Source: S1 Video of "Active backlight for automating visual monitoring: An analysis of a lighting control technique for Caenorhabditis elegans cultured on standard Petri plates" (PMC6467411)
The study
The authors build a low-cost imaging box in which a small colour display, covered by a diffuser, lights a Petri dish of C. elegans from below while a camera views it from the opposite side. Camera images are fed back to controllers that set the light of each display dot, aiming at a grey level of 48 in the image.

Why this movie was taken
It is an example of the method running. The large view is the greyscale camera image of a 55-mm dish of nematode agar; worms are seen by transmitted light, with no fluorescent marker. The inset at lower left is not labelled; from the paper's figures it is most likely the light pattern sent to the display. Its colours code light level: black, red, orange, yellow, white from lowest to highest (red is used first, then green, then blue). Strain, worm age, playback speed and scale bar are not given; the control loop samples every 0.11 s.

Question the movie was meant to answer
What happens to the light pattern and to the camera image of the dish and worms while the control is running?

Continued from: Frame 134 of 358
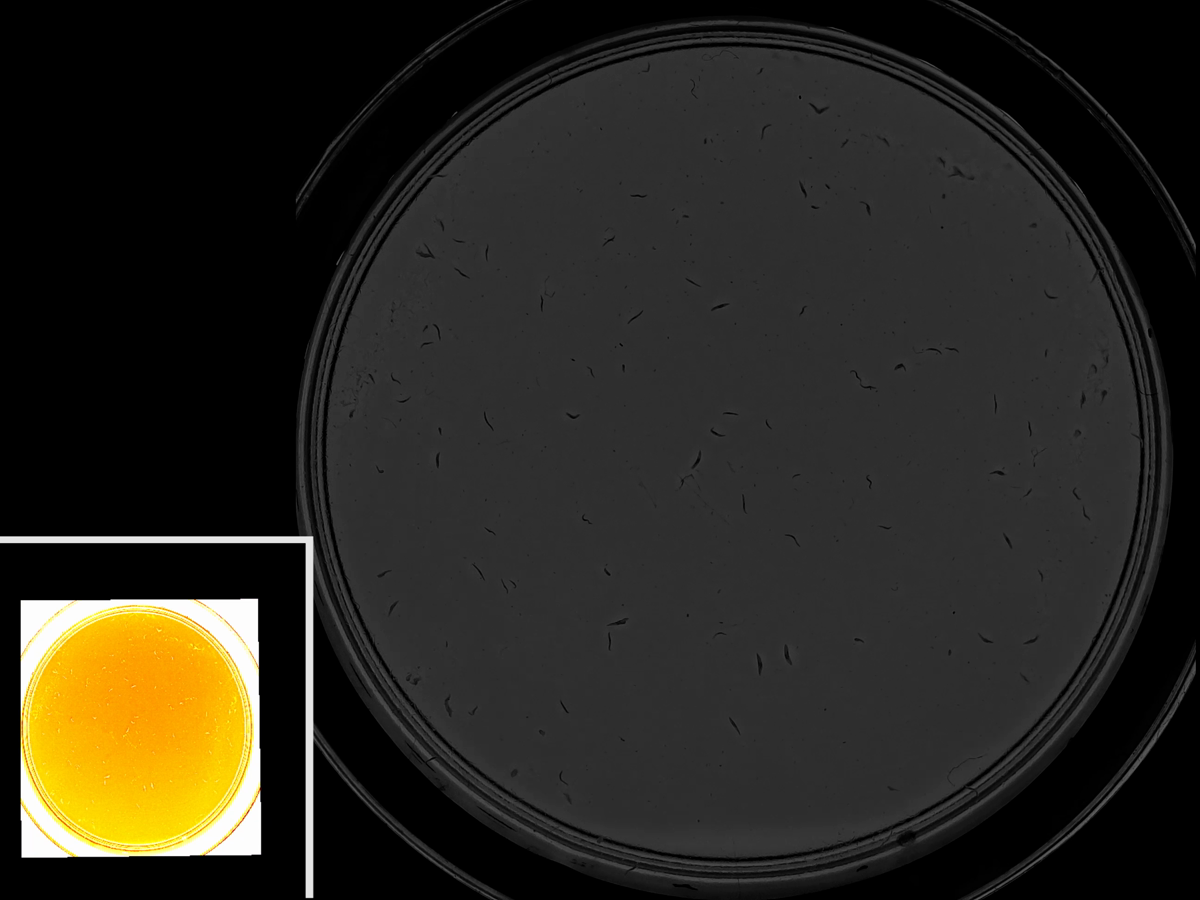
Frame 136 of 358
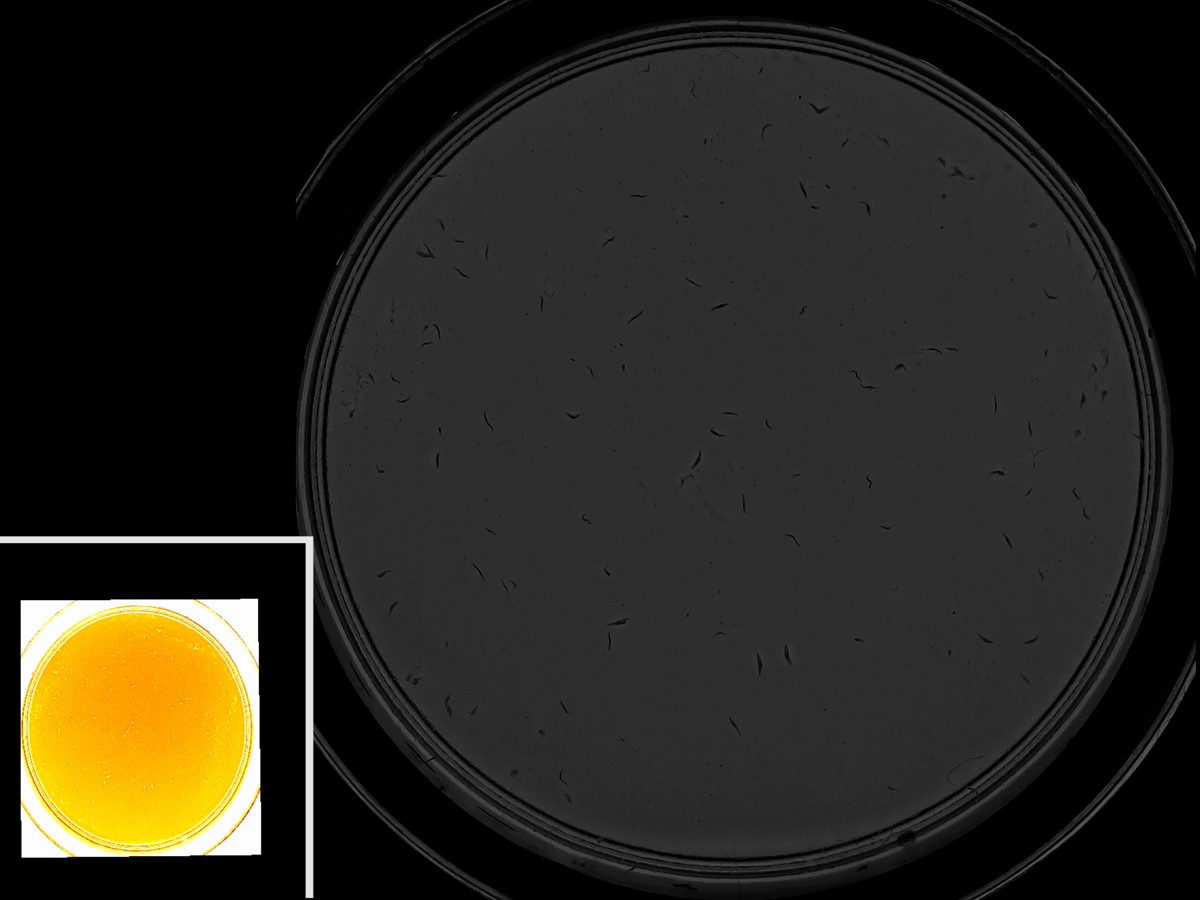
The worms toward the near edge receive another cut in light, and it takes much of the agar there slightly below the centre. The excess survives only as a narrow strip against the near wall, bordered by a faint darker band. The loop has gone from overshoot to a small undershoot, as a delayed feedback loop often does. The cut is smaller than those at frames 106 and 121, so the swing is shrinking and the loop is converging. The command under the agar has stopped falling and barely changes, and beyond the rim it stays at its limit.

The timing again fits a 15-frame cycle. The paired worms, the touching animals and the central group keep their places and bends across it. Counting from frame 16, this would be eight cycles, or 0.9 s if each lasts 0.11 s. An adult crawling at 0.1–0.3 mm/s would then have moved about 1–4 image pixels. No animal shows even that, so brisk crawling by most of them is already doubtful if the time scale is right, while slow crawling or resting remains possible.

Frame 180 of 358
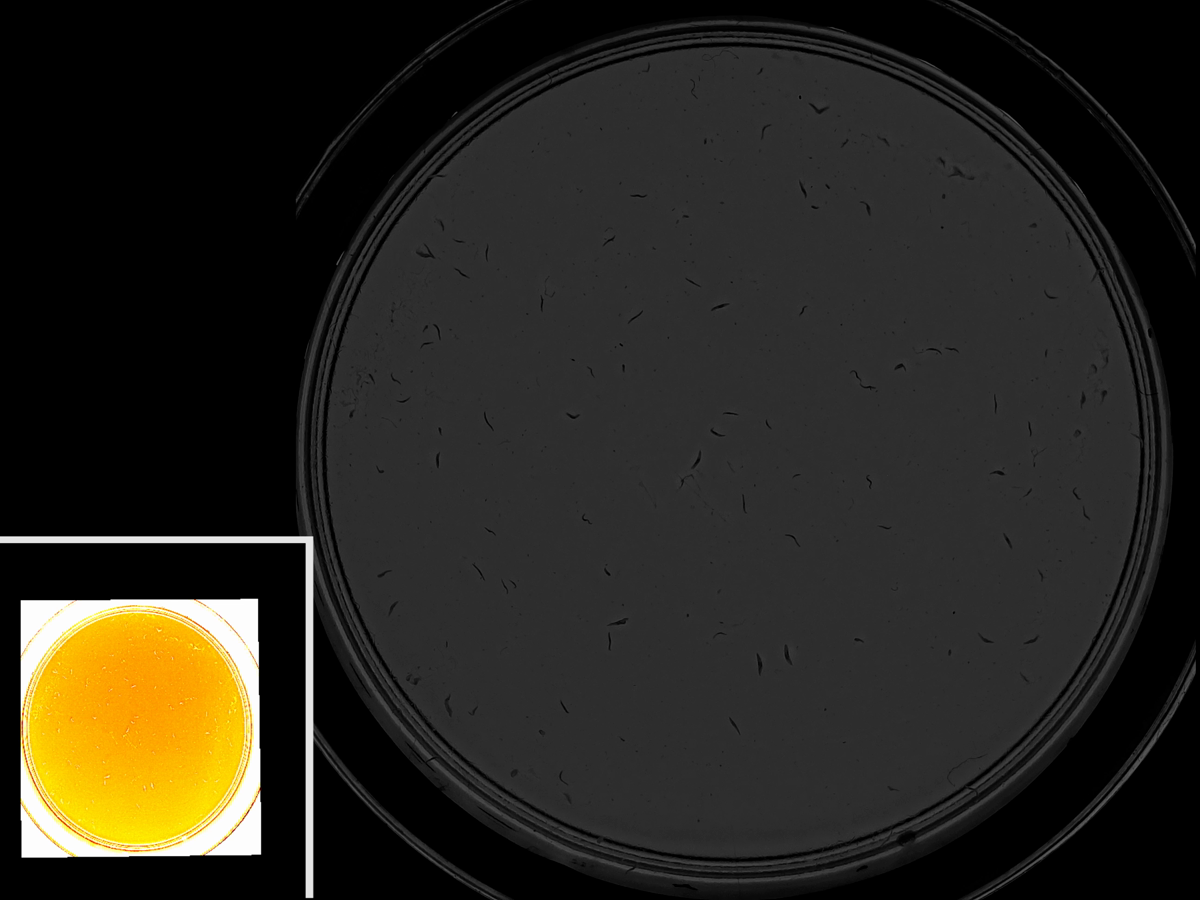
The worms now live under nearly steady, even light, because the feedback has little agar error left to correct. Two more updates fall in this interval. Agar toward the near rim recovers from its slight undershoot to match the centre, its command having been raised a little, and the bright strip against the near wall fades. Beyond the rim the drive stays at its limit, where more light cannot fix the error. A smaller swing after each correction is what convergence should look like.

The paired worms, the touching animals and the central group still match in place and bend, and no worm I can track has moved more than about 0.02 mm since the agar first became even. At 0.11 s per cycle, about 1.1 s would have passed since frame 16. Crawling adults elsewhere bend at roughly 0.3–0.8 Hz, so many should have visibly changed curvature by now, even with little travel. Stillness therefore begins to count against vigorous crawling by most animals, though slow crawling, rest, immobilisation or a shorter real interval all remain possible. The bodies also stay dark, so convergence over the agar has not erased the worms' shadows.

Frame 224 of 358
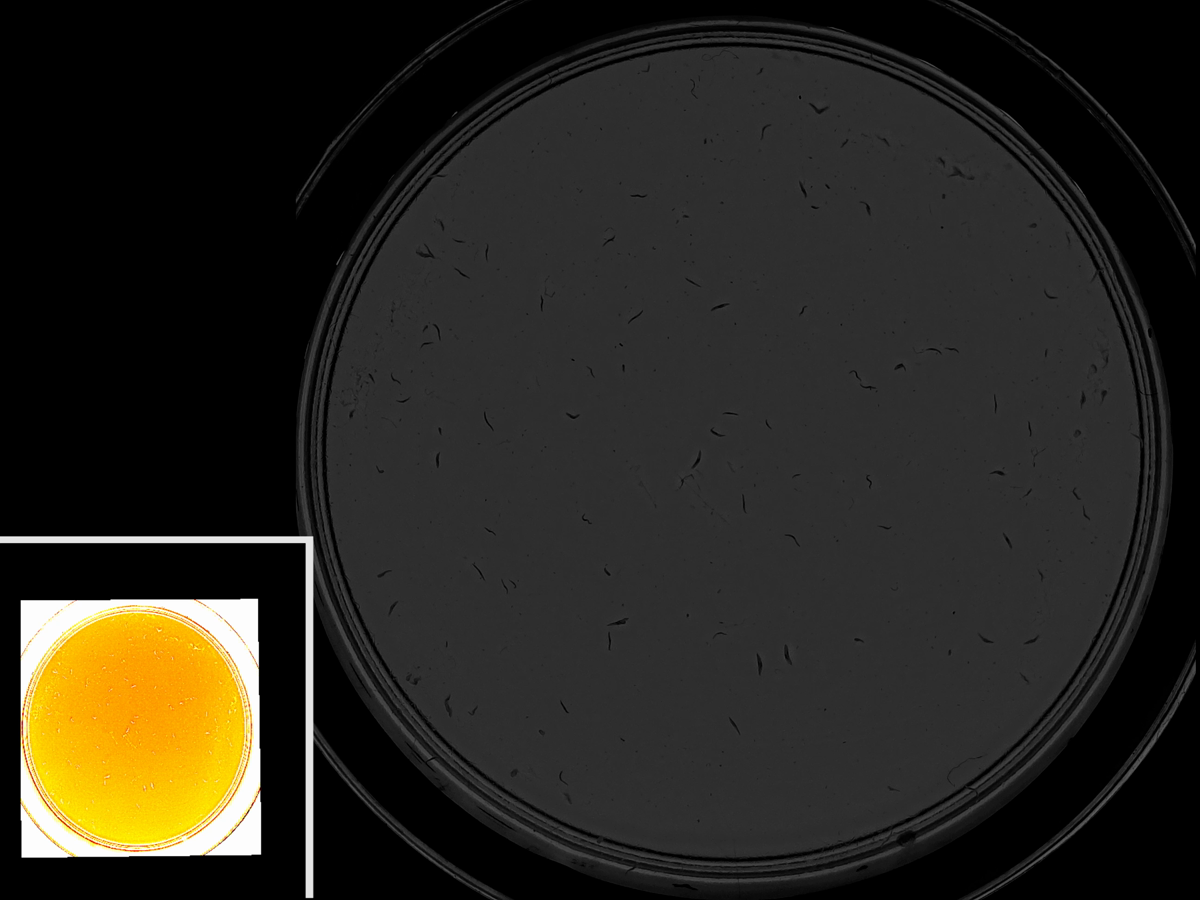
The worms remain still under a light field that has essentially settled. The agar keeps its even grey through about three more of the suggested 15-frame cycles, and beyond the rim the drive stays at its limit. Flecks in the pattern near the worms look perhaps slightly sharper. If real, the controller is still pushing against shadows it cannot remove, since the bodies stay as dark as before.

The paired worms, the touching animals and the central group keep their places and bends. At 0.11 s per cycle, about 1.5 s would have passed since frame 16, enough for a crawling adult to move roughly 2–6 image pixels and complete about half to one full body bend. No animal I can follow does so, which strengthens the case for a mostly resting or immobile population. Older adults often sit still unless prodded, but age is not given here and the time scale is inferred, so that is only a guess.

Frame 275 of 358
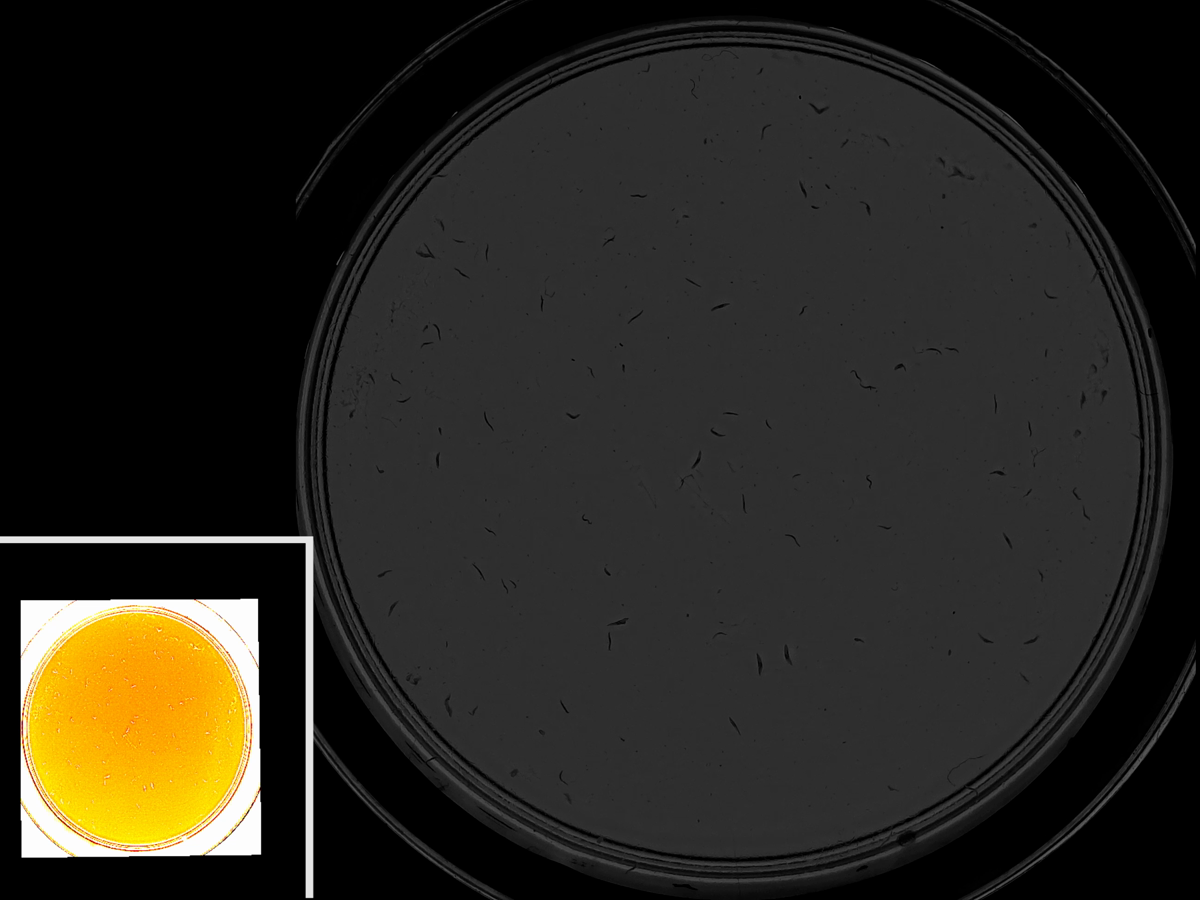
The worms stay put on agar whose brightness has stopped changing. It holds an even grey, and the pattern beyond the rim remains at its limit, so there is little left to correct in the open agar.

The pattern under the worms has not stopped. Flecks lying over the animals gain darker margins, while their bright cores weaken slightly, and the whole pattern under the agar grows grainier, probably because the controller keeps accumulating fine differences and image noise that the diffuser will not let it correct. The dark margins make sense if extra light aimed at a shadow spreads onto the agar beside the worm and is then trimmed there; the faint bright fringe around the bodies is weaker than it was around frame 134. Crawling worms would smear these corrections into trails. The flecks stay compact and fixed, as expected if the animals have not travelled.

At 0.11 s per suggested cycle, about 1.9 s would have passed since frame 16, roughly 0.6–1.5 body bends for a crawling adult. The paired worms, the touching animals and the central group keep their curves, which further favours rest or immobility, though the time scale is still inferred.

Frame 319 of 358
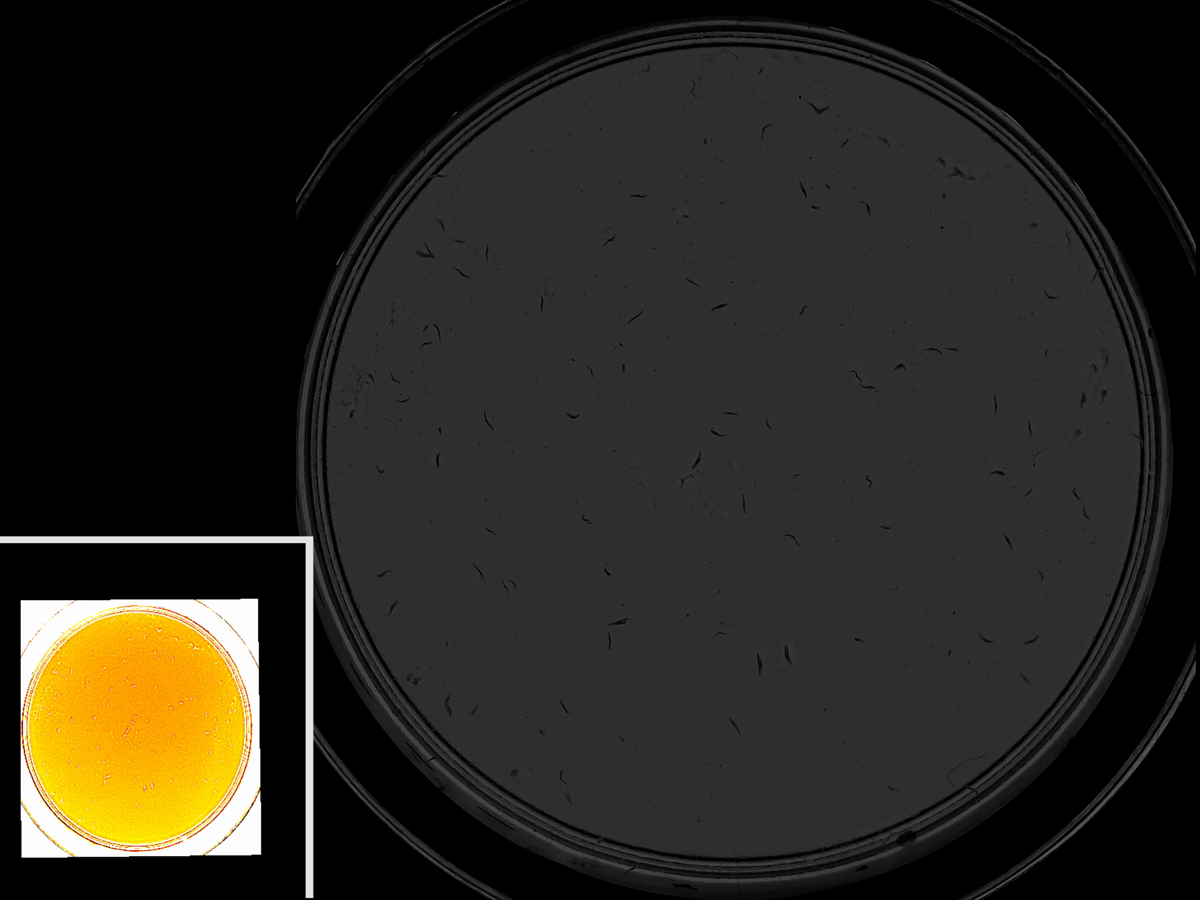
The worms stay still over about three more of the suggested control cycles, under a light field that holds steady across the agar. The paired worms, the touching animals and the central group keep their places and bends. At 0.11 s per cycle, about 2.2 s would have passed since frame 16, time for roughly 0.7–1.8 body bends in a crawling adult. Rest or immobility therefore gains a little more support, but the time scale is still inferred and the cause cannot be read from these frames.

The dark margins around the flecks deepen further, leaving several as a bright spot beside a darker one, while their positions hold. The controller is still accumulating correction around stationary shadows. The pattern between worms roughens as well, so part of the crisper look is general grain. The bodies remain as dark as before, so this growing local drive achieves little at the camera, probably because the diffuser blurs it or imperfect alignment makes it miss the animals, which stay distinguishable from their background.

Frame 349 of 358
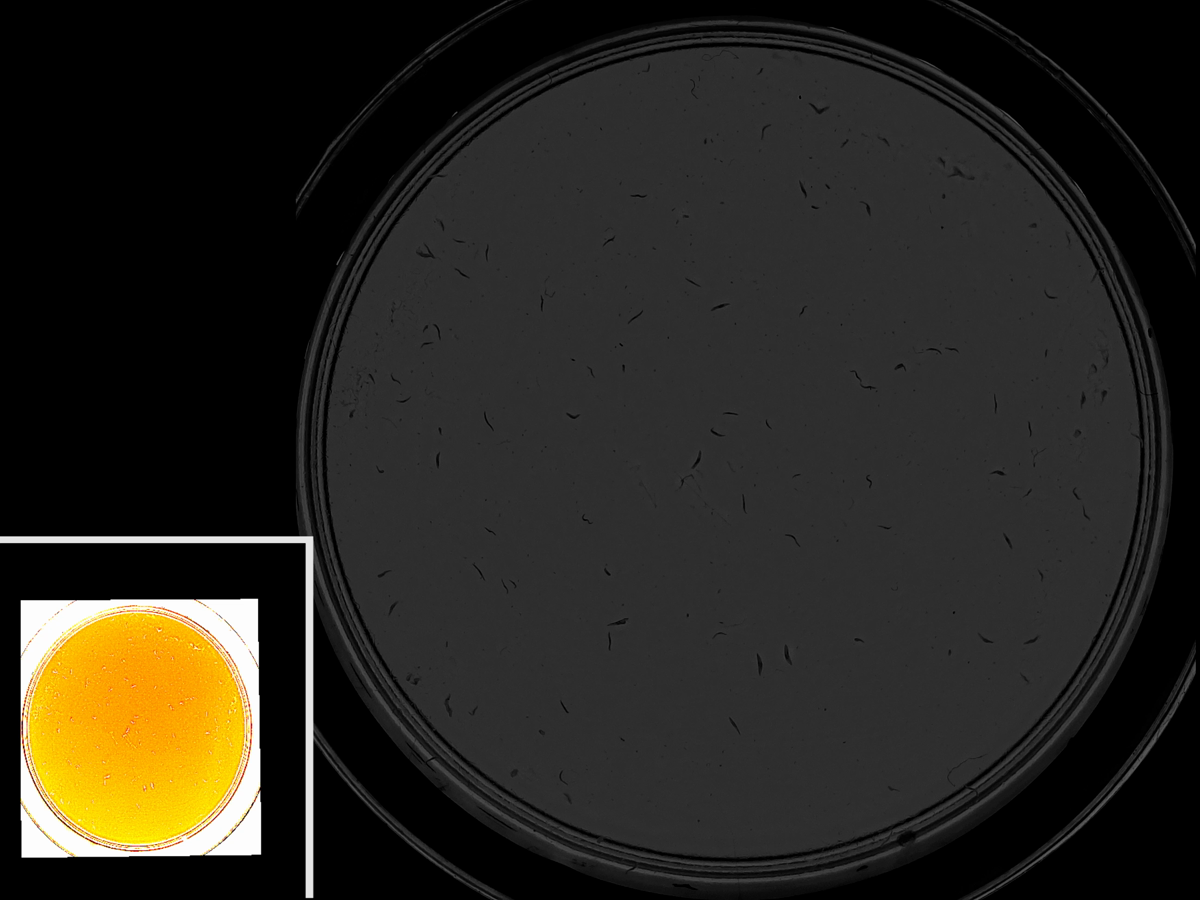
The worms stay unchanged on steady agar over two more of the suggested control cycles. The agar holds its even grey and the drive beyond the rim remains at its limit, but the pattern beneath the animals is still not steady: the dark margins around the flecks deepen again and the grain between them grows. The loop has converged for the agar, while at the scale of a worm it keeps pushing without result.

The paired worms, the touching animals and the central group keep their places and bends, and no worm I can track has moved more than about 0.02 mm since frame 60. At 0.11 s per cycle, about 2.4 s would have passed since frame 16, or roughly 0.7–2 body bends for a crawling adult. Wild-type adults on agar average about 0.13–0.15 mm/s, though the slowest manage only about 0.005 mm/s (PMC4814519). Rest or immobility therefore remains the better reading, with only very slow crawling possible on the inferred time scale, and a delayed response to light remains untested.

The steady agar shows what the feedback achieves: it gives worms at the edge and centre nearly the same background, while their bodies remain dark. That preserved contrast, probably helped by diffuser blur, keeps the animals detectable.

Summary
The system is a population of C. elegans on agar, lit from below by a display that the camera's own image adjusts. Worms appear dark because their bodies and gut scatter or absorb transmitted light. At frame 1 they barely stand out on dim agar (grey about 18). The scene then changes only in steps, every 15 frames from frame 16, and is held in between. At frame 16 the centre brightens by half while the near edge darkens; steps at 31, 46 and 61 bring the edges up to the centre. At 76–91 the near edge overshoots, ending nearly a fifth brighter than the centre, although its command is already being cut. Cuts at 106, 121 and 136 carry it slightly below the centre, and it recovers by about 180. This damped swing is most simply explained by delay in the loop. Outside the rim, where almost no light returns, the drive climbs to its limit by frame 121. The agar then holds an even grey near 46, while the pattern near worms keeps gaining dark margins and grain. About 65 worm-sized objects move less than about 0.02 mm from frame 60 to the end. No clock is shown; if each step is one 0.11-s control cycle, frames 16–349 span about 2.4 s.

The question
While control runs, the pattern changes from nearly uniform to a map of light loss: lowest under the centre and far side, higher toward the near rim, and maximal outside. The image changes from dim (1) to bright but uneven (59), nearly even (73), edge-bright (104), slightly edge-dark (136), and even (about 180–349). Worms become easy to see and stay darker than the agar, at about half its grey. The command stops changing where the agar's grey in the video is close to 46, and rises or falls in proportion to the difference. The loop thus reaches its own target, which is probably the stated 48 slightly altered by video conversion. Real time remains inferred. The movie does not test how control copes with moving worms, because none visibly moved.

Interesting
1. The worms show no visible crawling or escape as light rises. This could mean rest, age-related inactivity or immobilisation, or simply a very short recording. Wild-type adults average about 0.13–0.15 mm/s on agar (PMC4814519), so the stillness is striking if the 0.11-s scale is right. Avoidance is untested: even a direct UV-A pulse to the head is scored over a few seconds (PMC7755287), and blue is almost absent under the agar. I am confident of the stillness and unsure of its cause. Timestamped recording for minutes, a tap stimulus, and wild type beside *lite-1* mutants under each colour would separate these.

2. Flecks in the pattern lie over the worms. From about frame 60 a faint bright fringe appears on the agar around them, and the pattern then develops growing dark margins there, probably because light meant for a shadow spreads past the body and is trimmed. Resting worms may therefore receive a different and drifting light dose from crawling ones, which could itself alter behaviour. I am moderately confident of the fringe and margins and have low confidence that the dose reaching the body changes. It could be tested by measuring light at the agar and comparing activity under closed-loop and fixed lighting.

3. Worms are scattered without gathering on any visible lawn, and fine lines lie beside the central animals. This could reflect earlier roaming, absent food, or a thin lawn the camera cannot resolve; the lines may be tracks or scratches. I have low confidence. Higher magnification, labelled bacteria and recording from plating would test this.

